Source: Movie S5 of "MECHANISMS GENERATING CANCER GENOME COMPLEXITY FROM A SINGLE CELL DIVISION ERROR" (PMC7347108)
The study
The authors induce chromosome bridges, strands of DNA that still connect two daughter cells after division, in cultured human cells. They follow the bridges by live imaging and test what affects their fate, including drugs that act on the actomyosin cytoskeleton.

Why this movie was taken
It belongs to a drug-exchange experiment. Cells were allowed to divide and form bridges in normal medium, then the medium was exchanged for one containing Latrunculin A, an inhibitor of actin assembly. The cells are probably RPE-1, but the available caption text does not name the line or the bridge-induction method. GFP-BAF, a reporter that labels chromosome bridges and also shows the nuclei, is in grayscale; in the frames stronger signal appears darker. Single panel. Red arrowheads mark the two daughter cells of interest, connected by a long bridge at the start. The red label reads "NO DRUG" and later "LATRUNCULIN A". One frame every 10 min, about 11 h in total; no printed clock or scale bar.

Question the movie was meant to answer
What happens to the bridge and to the two connected cells before and after the drug is added?

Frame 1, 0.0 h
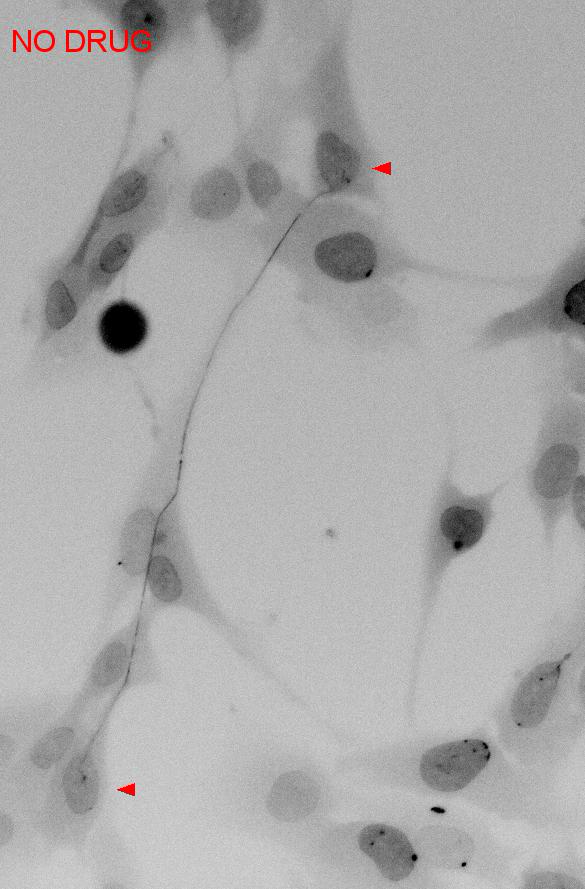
Two daughter cells that never fully separated their chromosomes are still joined by a thread of chromatin running from one nucleus to the other. GFP-BAF reports it because BAF binds double-stranded DNA and links it to nuclear-envelope proteins. From other work, such bridges are usually wrapped in envelope continuous with both nuclei. As the daughters crawl apart, their adhesions and contractile actomyosin cytoskeleton can transmit force through the nuclei to the bridge. Latrunculin A sequesters actin monomers, so the experiment will ask whether an intact actin network is needed to stretch and break the DNA.

Before the drug, the bridge appears unbroken and already greatly extended, spanning roughly ten nuclear lengths, so the daughters have probably migrated far apart since division. BAF forms a thin, uneven line with small beads, which may reflect local differences in chromatin or envelope. The bridge bends where it passes neighbouring cells, suggesting that they deflect or hold it, so tension may not be uniform along it. The marked nuclei remain compact, without gross distortion. Many unmarked cells are spread or elongated with thin processes, consistent with a working cytoskeleton. Intense BAF spots at several other nuclei may be micronuclei, bridge remnants or sites of envelope damage; one frame cannot distinguish these.

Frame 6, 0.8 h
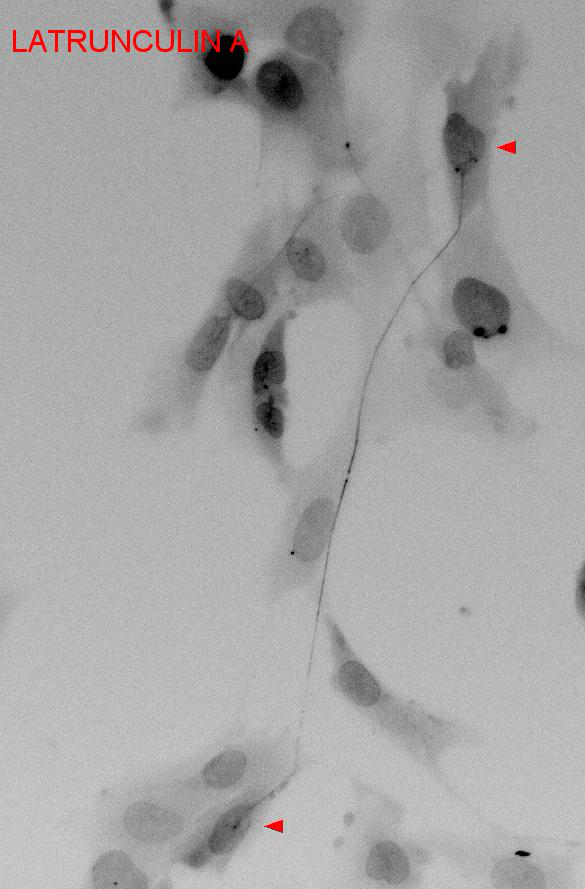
Before the drug, the daughters pull slightly further apart and the bridge takes the load without breaking. The distance between their nuclei grows by roughly 7%, mostly in the first half hour, then levels off. The bridge straightens midway as a neighbouring cell moves off it, supporting the earlier idea that neighbours can hold or deflect it. Lower down it still turns sharply at the edge of a cell cluster.

Elsewhere, two unmarked cells divide, and BAF shows a link between the separating chromatin masses in both, probably new chromosome bridges. The first pair respreads by 0.7 h.

Latrunculin A arrives by 0.8 h, when the field also jumps, probably from the exchange. The upper marked cell now has a ragged margin and the lower one looks narrower, plausibly the first loss of actin support. The nuclei have not sprung together since 0.7 h, so any relaxation of the bridge is not yet measurable.

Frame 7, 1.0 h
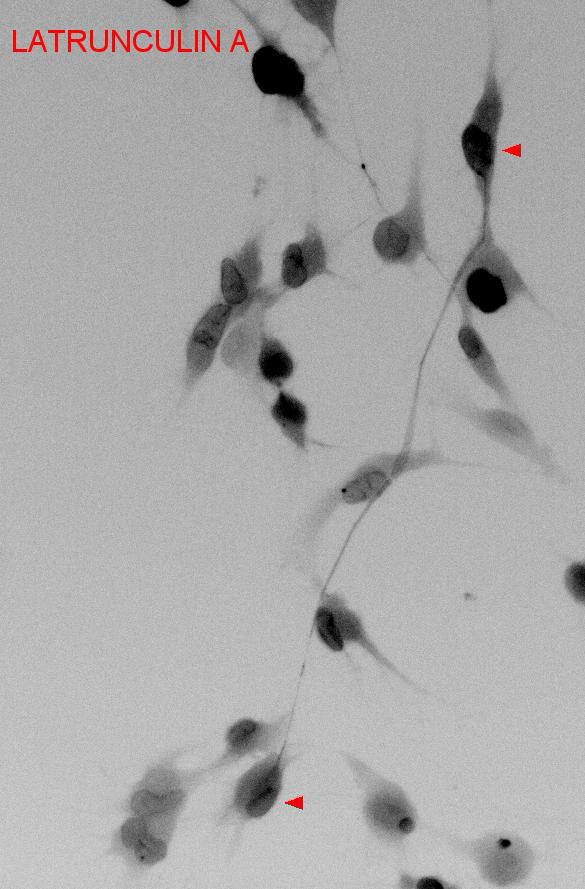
Latrunculin A is now collapsing the cells' actin support, and the bridge survives it unbroken. Almost every cell has lost its broad spread sheet and drawn into a small body with thin tapering tails, probably strands still held by old adhesions and by microtubules, which the drug does not target directly. This supports reading the first ragged margins as early actin loss.

The nuclei shrink in outline, darken and sometimes fold, as expected if actin no longer flattens them and they become thicker. That could explain much of their stronger BAF signal, although the nearly black nuclei may also have taken up more BAF.

The daughter nuclei come about 7% closer, undoing roughly the earlier gain. The bridge loses its sharp corner beside the lower daughter but now bends at a contracted mid-way neighbour, so retracting cells still redirect it. Its upper stretch looks broader, probably from cytoplasm drawn along it. Pulling force has likely dropped, but the bridge is not slack.

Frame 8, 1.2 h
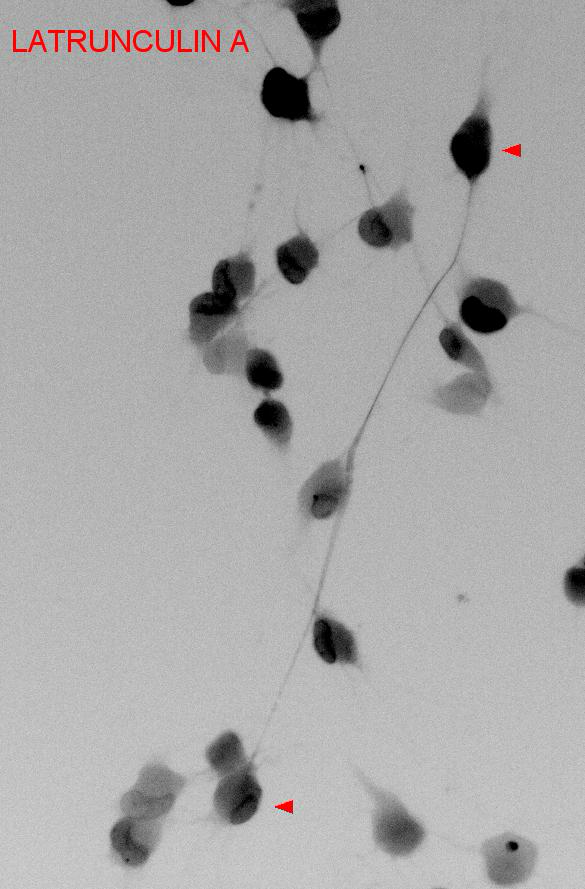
Losing actin has now rounded nearly every cell, but the bridge stays continuous and visibly taut. Most of the tapering tails seen at 1.0 h have retracted, leaving compact bodies and a few fine threads, probably retraction fibres and, where BAF beads mark them, other bridges. The upper daughter's nucleus merges with its dark, rounded body, and several neighbours' nuclei are deeply indented, as expected when the support that flattens them is lost.

Despite this collapse, the daughters do not recoil together: their nuclei stay about as far apart, or 2–3% farther. The mid-way neighbour shifts as it rounds and the bridge goes with it, while the dark-nucleus neighbour draws away from the upper stretch. The bridge therefore lies closer to a straight path, with little change in its length. It thus probably still bears some tension, held by residual attachments at the daughters rather than active crawling. The upper stretch thins again, so its earlier breadth probably came from cytoplasm, partly the neighbour's.

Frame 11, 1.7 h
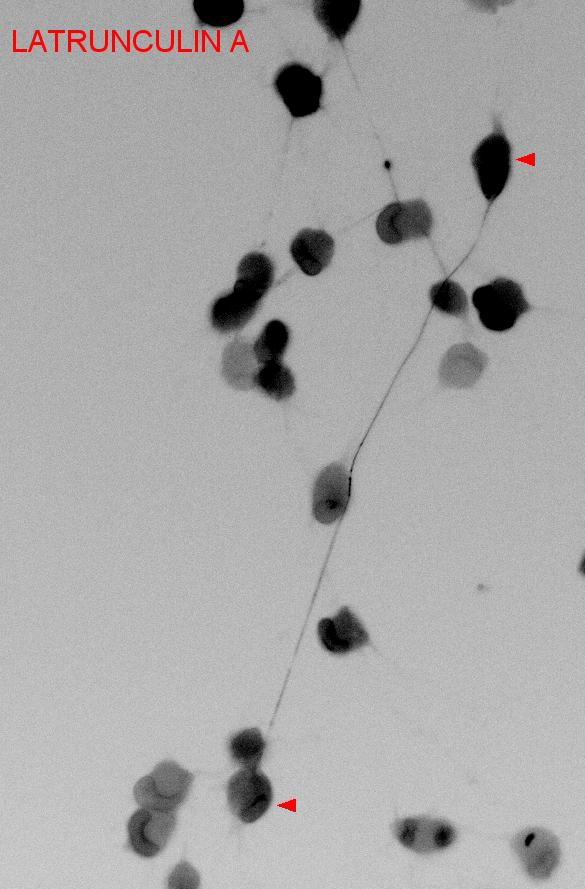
Without actin, the daughters are now drawing together slowly while the bridge stays unbroken: their nuclei come about 2–3% closer, gradually, reversing the small separation seen at 1.2 h. Residual adhesions probably yield bit by bit, so the bridge loses tension rather than snapping back. A small rounded neighbour, tethered by its own thread, moves up to the bridge, which stays curved above that contact. Beside the mid-way neighbour, a short stretch gains BAF from about 1.5 h. Chromatin may be compacting there as load falls, or a local envelope break may be exposing DNA to BAF.

Near the lower edge of the field, a cell with diffuse BAF and no distinct nucleus elongates by 1.7 h and shows BAF on two separate masses. This fits anaphase or telophase, when BAF is known to return to chromatin. Spindle microtubules can evidently still segregate chromosomes, but cytokinesis needs actin, so this cell may fail to cleave; no clear furrow is visible yet.

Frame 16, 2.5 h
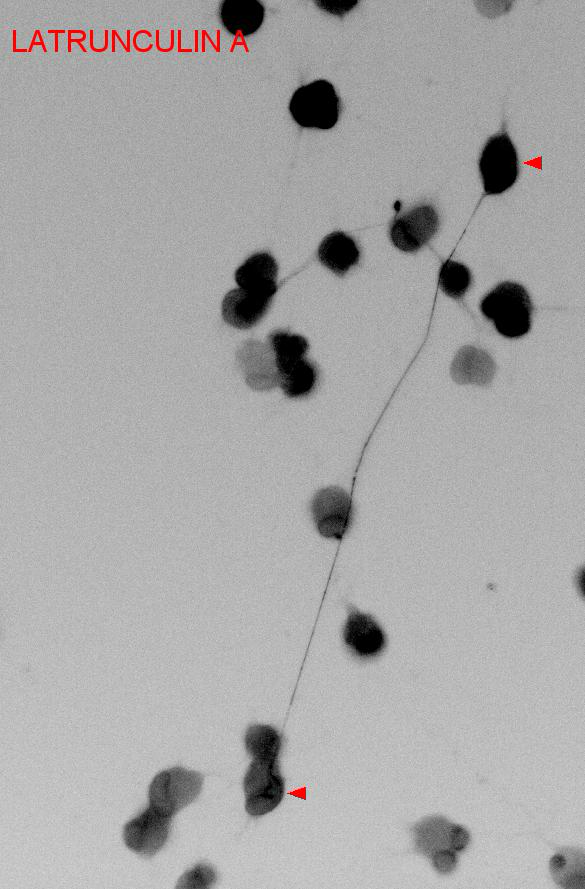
Without actin, the system has largely settled: the daughters come only about 1–2% closer, and the bridge between them stays continuous. It now has a new corner just below the small rounded neighbour, with nearly straight runs on either side. It probably still carries some tension and is held sideways there, perhaps by a fine tether or sticking to the substrate. The BAF-rich stretch beside the mid-way neighbour fades, while short BAF-rich segments appear higher up. These local changes are therefore transient and need not mark lasting envelope damage.

A different thread fares worse. Its BAF bead is pulled up close to one end cell, mostly between 2.0 and 2.4 h, and the far part disappears, suggesting that the thread broke or detached and then recoiled. At 2.5 h the bead still sits just outside that cell.

The dividing cell bears out the predicted cytokinesis failure. Its two chromatin masses draw back together as the cell re-rounds by 2.2 h, with no separate daughters. Two small round bodies, probably re-forming nuclei, then bulge from one side.

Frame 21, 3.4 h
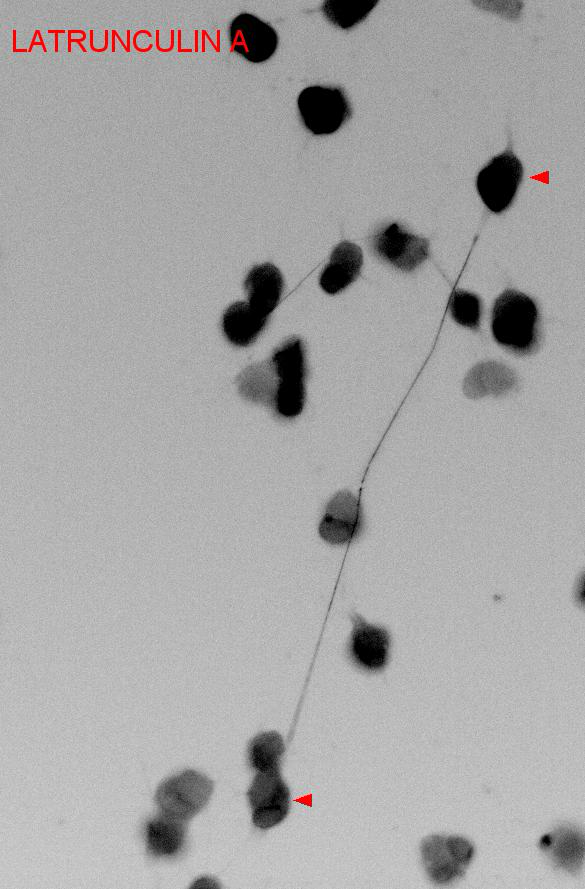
Without actin, the bridge and its daughters stay in the near-steady state reached earlier: the thread remains continuous, and the nuclei come only about 1% closer, mainly as the upper daughter rounds and eases toward its sister late in the interval. Both ends of the bridge look fainter, but probably because the rounded cells lift them out of focus, not because they are breaking.

The corner below the small neighbour softens while that neighbour slides down the bridge and partly off it. The sideways hold proposed at 2.5 h was therefore probably a yielding attachment, and the DNA thread is still tight enough to straighten as it gives way.

Rounded neighbours remain mobile without spreading. One becomes two-lobed from about 3.0 h, perhaps as its nucleus bulges within a weakened cortex. The cell that failed to divide draws its two small bodies back into one lobed mass with no daughter separating, further supporting cytokinesis failure and probably leaving it binucleate.

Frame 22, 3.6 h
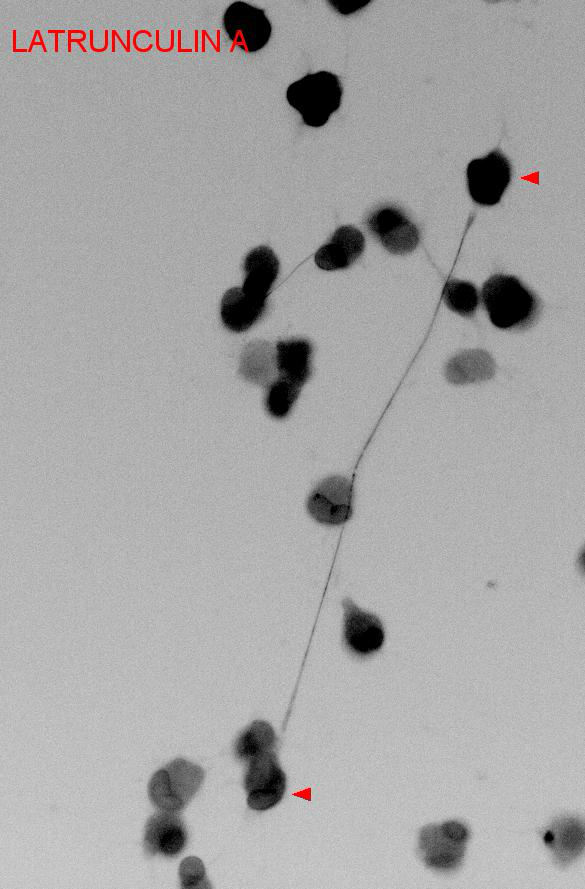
Without actin, the upper daughter gives way a little further while the bridge stays continuous. The nuclei come about 2% closer in this single interval. Nearly all of this comes from the upper daughter, which loses its taper toward the bridge and rounds up; the lower daughter moves only with the drift shared by the whole field. A residual attachment at the upper cell has probably yielded.

The BAF-thickened segment at that end of the bridge now lies almost against the cell body and widens into a small cone. This strengthens the earlier view that the faint end was out of focus rather than broken. Some bridge chromatin or its envelope may be drawing back into the cell as tension eases, though refocusing could contribute. The bends farther along barely change, so the slack is small and local.

Two neighbours become more lobed, one developing a clear waist, plausibly because a cortex without actin cannot keep its shape even.

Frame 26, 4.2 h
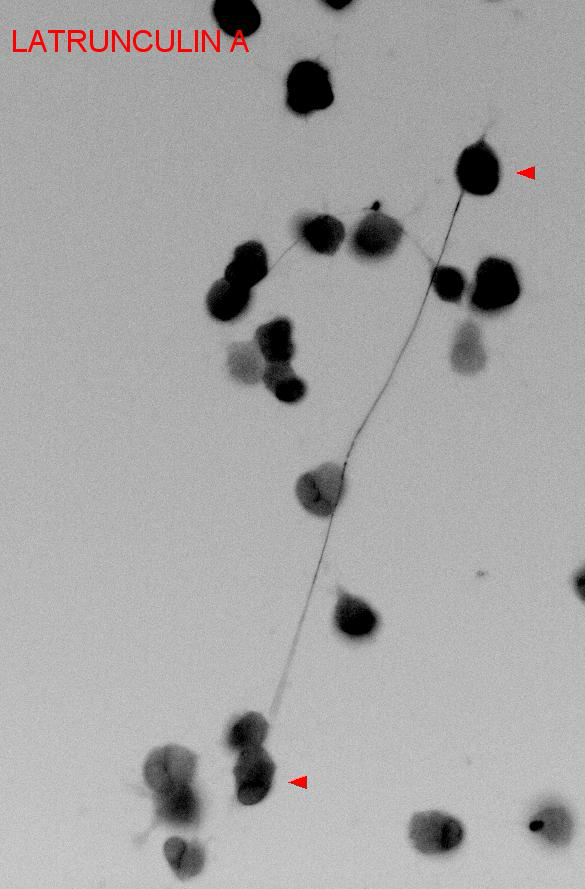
Without actin, the daughters stop approaching one another for now: their nuclei stay within about 1% of their earlier separation and the bridge remains continuous. The release at 3.6 h was therefore a small, self-limiting slip. The upper daughter is drawn to a short point where a fine tether leaves its far side, opposite the bridge, clearest from 3.9 h. That tether, probably a retraction fibre still attached to the substrate, could balance the pull of the bridge without any active crawling.

The cone at the upper end sharpens into a thin, BAF-rich thread that meets the cell body, so I would now read the cone mainly as defocus rather than chromatin drawn into the cell. The lower end blurs instead, probably because it has left the focal plane.

In a two-lobed neighbour, a compact BAF-dense body lies at the cell edge and sits clear of the main mass by 4.2 h. It follows on from the bead of the thread that failed by 2.4 h, which came to rest against this same cell, so it is most likely recoiled bridge material rather than a new micronucleus. It remains attached by a fine thread toward the next cell.

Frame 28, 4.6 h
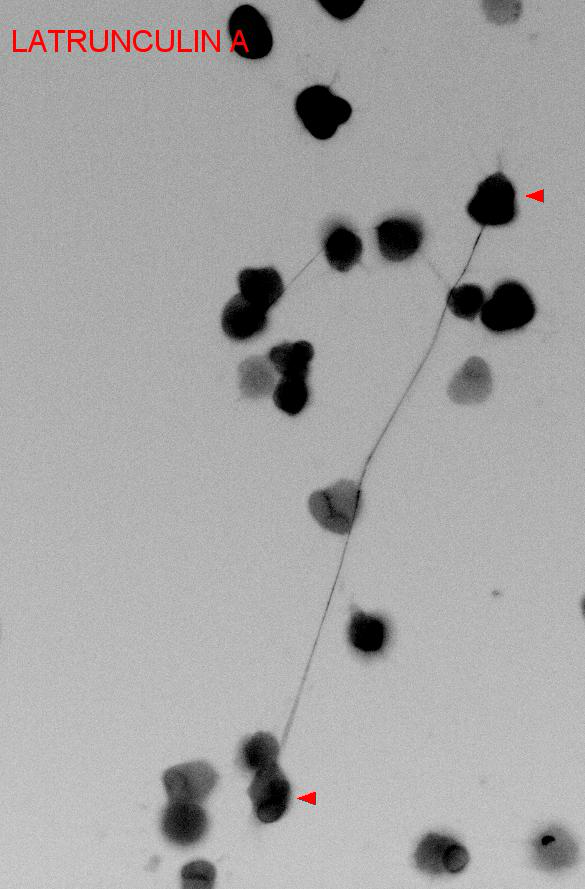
Without actin, the upper daughter slips again while the bridge stays continuous. The nuclei come about 2% closer, mostly after 4.4 h, and the lower daughter moves only with the shared drift. The upper daughter first bulges toward the bridge at 4.4 h, then follows. Its far-side threads persist, so attachment there probably yields stepwise, by stretching or partial detachment, rather than letting go. The balance at 4.2 h was therefore only temporary.

The slack is taken up locally: the bridge bends more clearly beside the small rounded neighbour, where a thread from another cell also reaches it, so that contact or tether probably holds it sideways. Below, it remains nearly straight. Its lower end sharpens again, supporting defocus rather than damage.

A BAF-dense body beside a neighbour near the upper bridge is no longer separate by 4.4 h, and another near the lower edge now overlaps its cell. Such bodies probably remain tethered and mobile rather than being permanently expelled.

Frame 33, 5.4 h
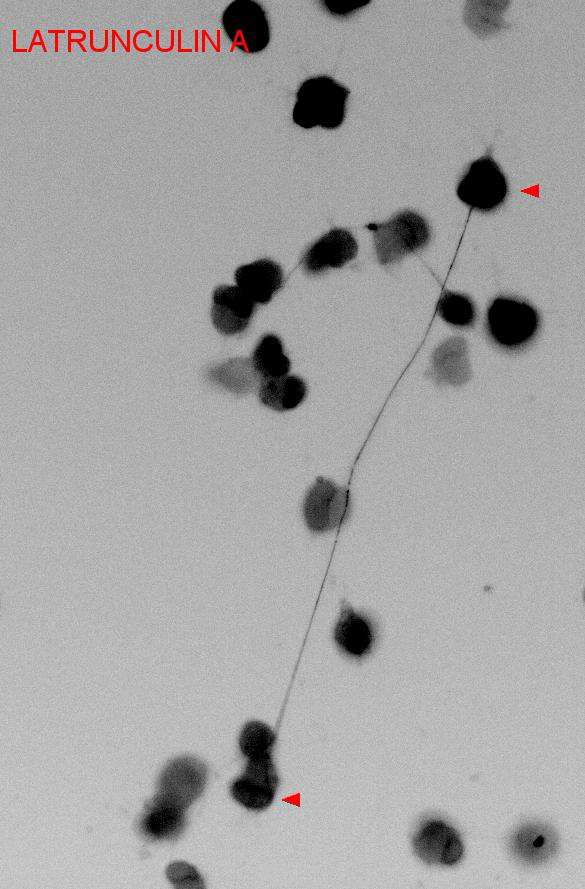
Without actin, the upper daughter shifts back toward its far-side threads, so the nuclei move about 2% farther apart by 5.1-5.2 h and then level off. The lower daughter mostly follows the shared drift, and the bridge stays continuous and straightens beside the small rounded neighbour. This roughly reverses the 4.6 h slip, which I would now read as reversible stretch or rocking on the tether rather than lasting detachment. The threads probably recoil elastically; residual actin or microtubules could contribute. The DNA bears this small reload without breaking.

The small neighbour stays against the bridge but parts from its larger partner by 5.2 h, so the contacts between these rounded cells are weak.

Near the upper bridge, a neighbour separates into pale and dark lobes. Its BAF-dense body, most likely the bead left by the thread that failed by 2.4 h, comes clear of the cell again from 4.7 h and by 5.4 h sits on the thread leading to the next cell. It is thus mobile but still tethered.

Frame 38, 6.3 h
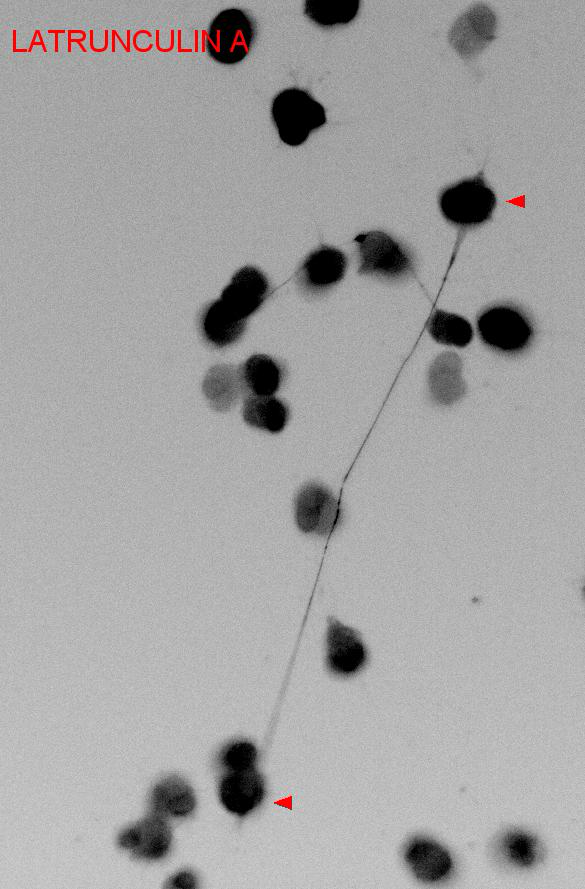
Without actin, the upper daughter yields again and the bridge stays continuous. The nuclei come about 2% closer, gradually from about 5.8 h, erasing the 5.4 h rebound. This supports reversible give in the upper cell's tethers, not a lasting recovery. The neighbour that rounded up against the lower daughter by 1.2 h presses closer to it, giving the pair a more compact outline. BAF widens at the upper end at 5.8 and 6.3 h but is narrower between, again favouring focus or shape over chromatin entering the cell. The small neighbour is drawn out toward the bridge where the other thread meets it, suggesting adhesion there.

Two other cells pass through mitosis. Beside the lower daughter, a pale cell with a clear nucleus at 5.2 h shows only diffuse BAF by 5.4 h, as BAF leaves chromatin, then two dense masses on opposite sides at 5.8 h and mottled lobes by 5.9 h. It therefore segregates its chromatin without actin, but no daughters separate. The lower-edge cell loses its dense spot by 5.8 h and becomes a smooth sphere of diffuse BAF, which then gathers on a single off-centre mass at 6.1 h. That fits mitotic exit without visible chromosome separation.

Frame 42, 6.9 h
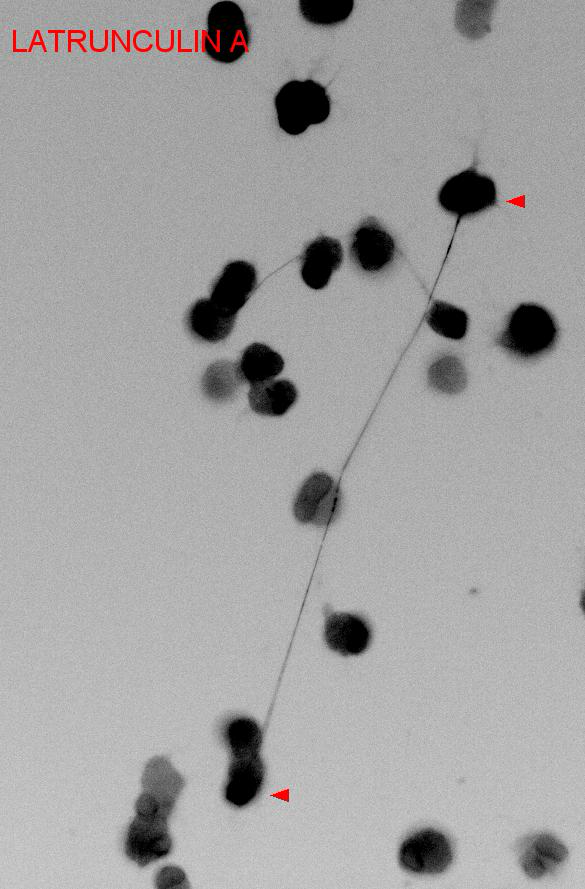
Without actin, the daughters hold their separation to within about 1%, and the bridge stays continuous, so passive tethers again balance its pull. The movement at the lower end belongs mostly to the neighbour pressed against the lower daughter. The pair becomes waisted at 6.4 h and again by 6.9 h as the two rounded cells draw slightly apart, while the daughter itself stays nearly fixed on the substrate. The bridge passes along this neighbour's edge to reach the daughter, so their contact could steady the bridge's lower end, but the frames do not show whether they adhere.

At the upper daughter, the wide cone narrows by 6.9 h to a thin, BAF-rich thread that meets the cell body, while the lower end is still blurred. The two ends sharpen independently, again making the cone look like defocus.

The small neighbour keeps its pointed contact where the other thread meets the bridge, even as its former partner moves farther off; it adheres better there than to that cell. Beside the lower daughter, the cell that has just left mitosis remains one body carrying round lobes, still touching a darker neighbour, with no separate daughters. That is consistent with failed cytokinesis.

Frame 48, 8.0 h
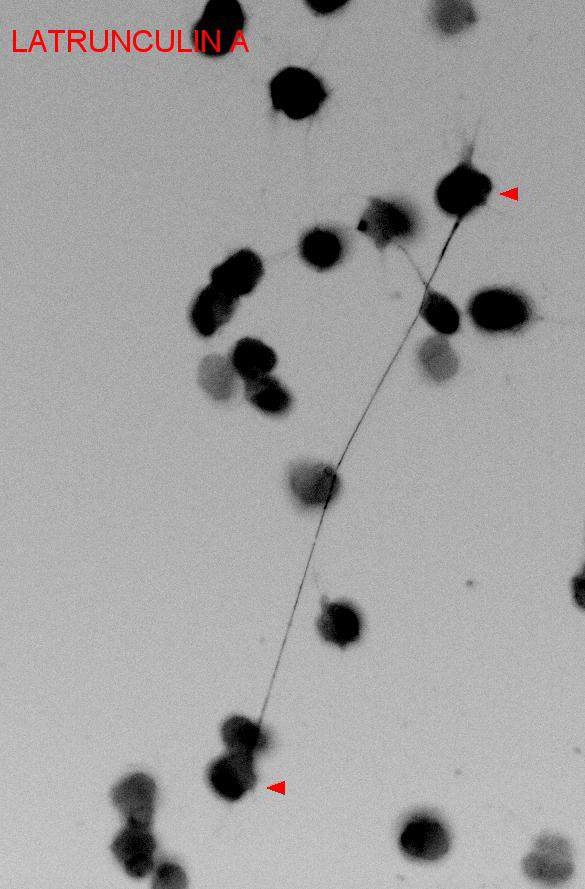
Without actin, the two daughters end the interval at the separation they began with, and the bridge stays continuous, so neither cell is generating a sustained pull. In between, the upper daughter shifts toward its far-side threads and the nuclei move about 2–3% apart by 7.4 h. It then swings sideways at 7.6 h, bending the bridge at the small neighbour, and returns by 7.8–8.0 h as the bridge straightens. That looks like a rounded cell rocking between the bridge and its far-side threads rather than crawling. At 7.6 h it also touches a stretched neighbour, but they part by 7.8 h.

That neighbour's BAF-dense body comes clear by 7.1 h, sits on the thread at 7.6 h and returns to the cell edge, further support for a tethered body.

The small neighbour's former larger partner draws a taper toward it at 7.3 h, rounds up by 7.4 h, then moves nearer by 8.0 h. A fine thread between them is visible at 7.1 h, so their earlier parting was probably incomplete; elastic recoil or microtubules could drive the return. Beside the lower daughter, the undivided post-mitotic cell shows two round, rimmed bodies at 7.3–7.4 h, probably the two nuclei left by failed cytokinesis.

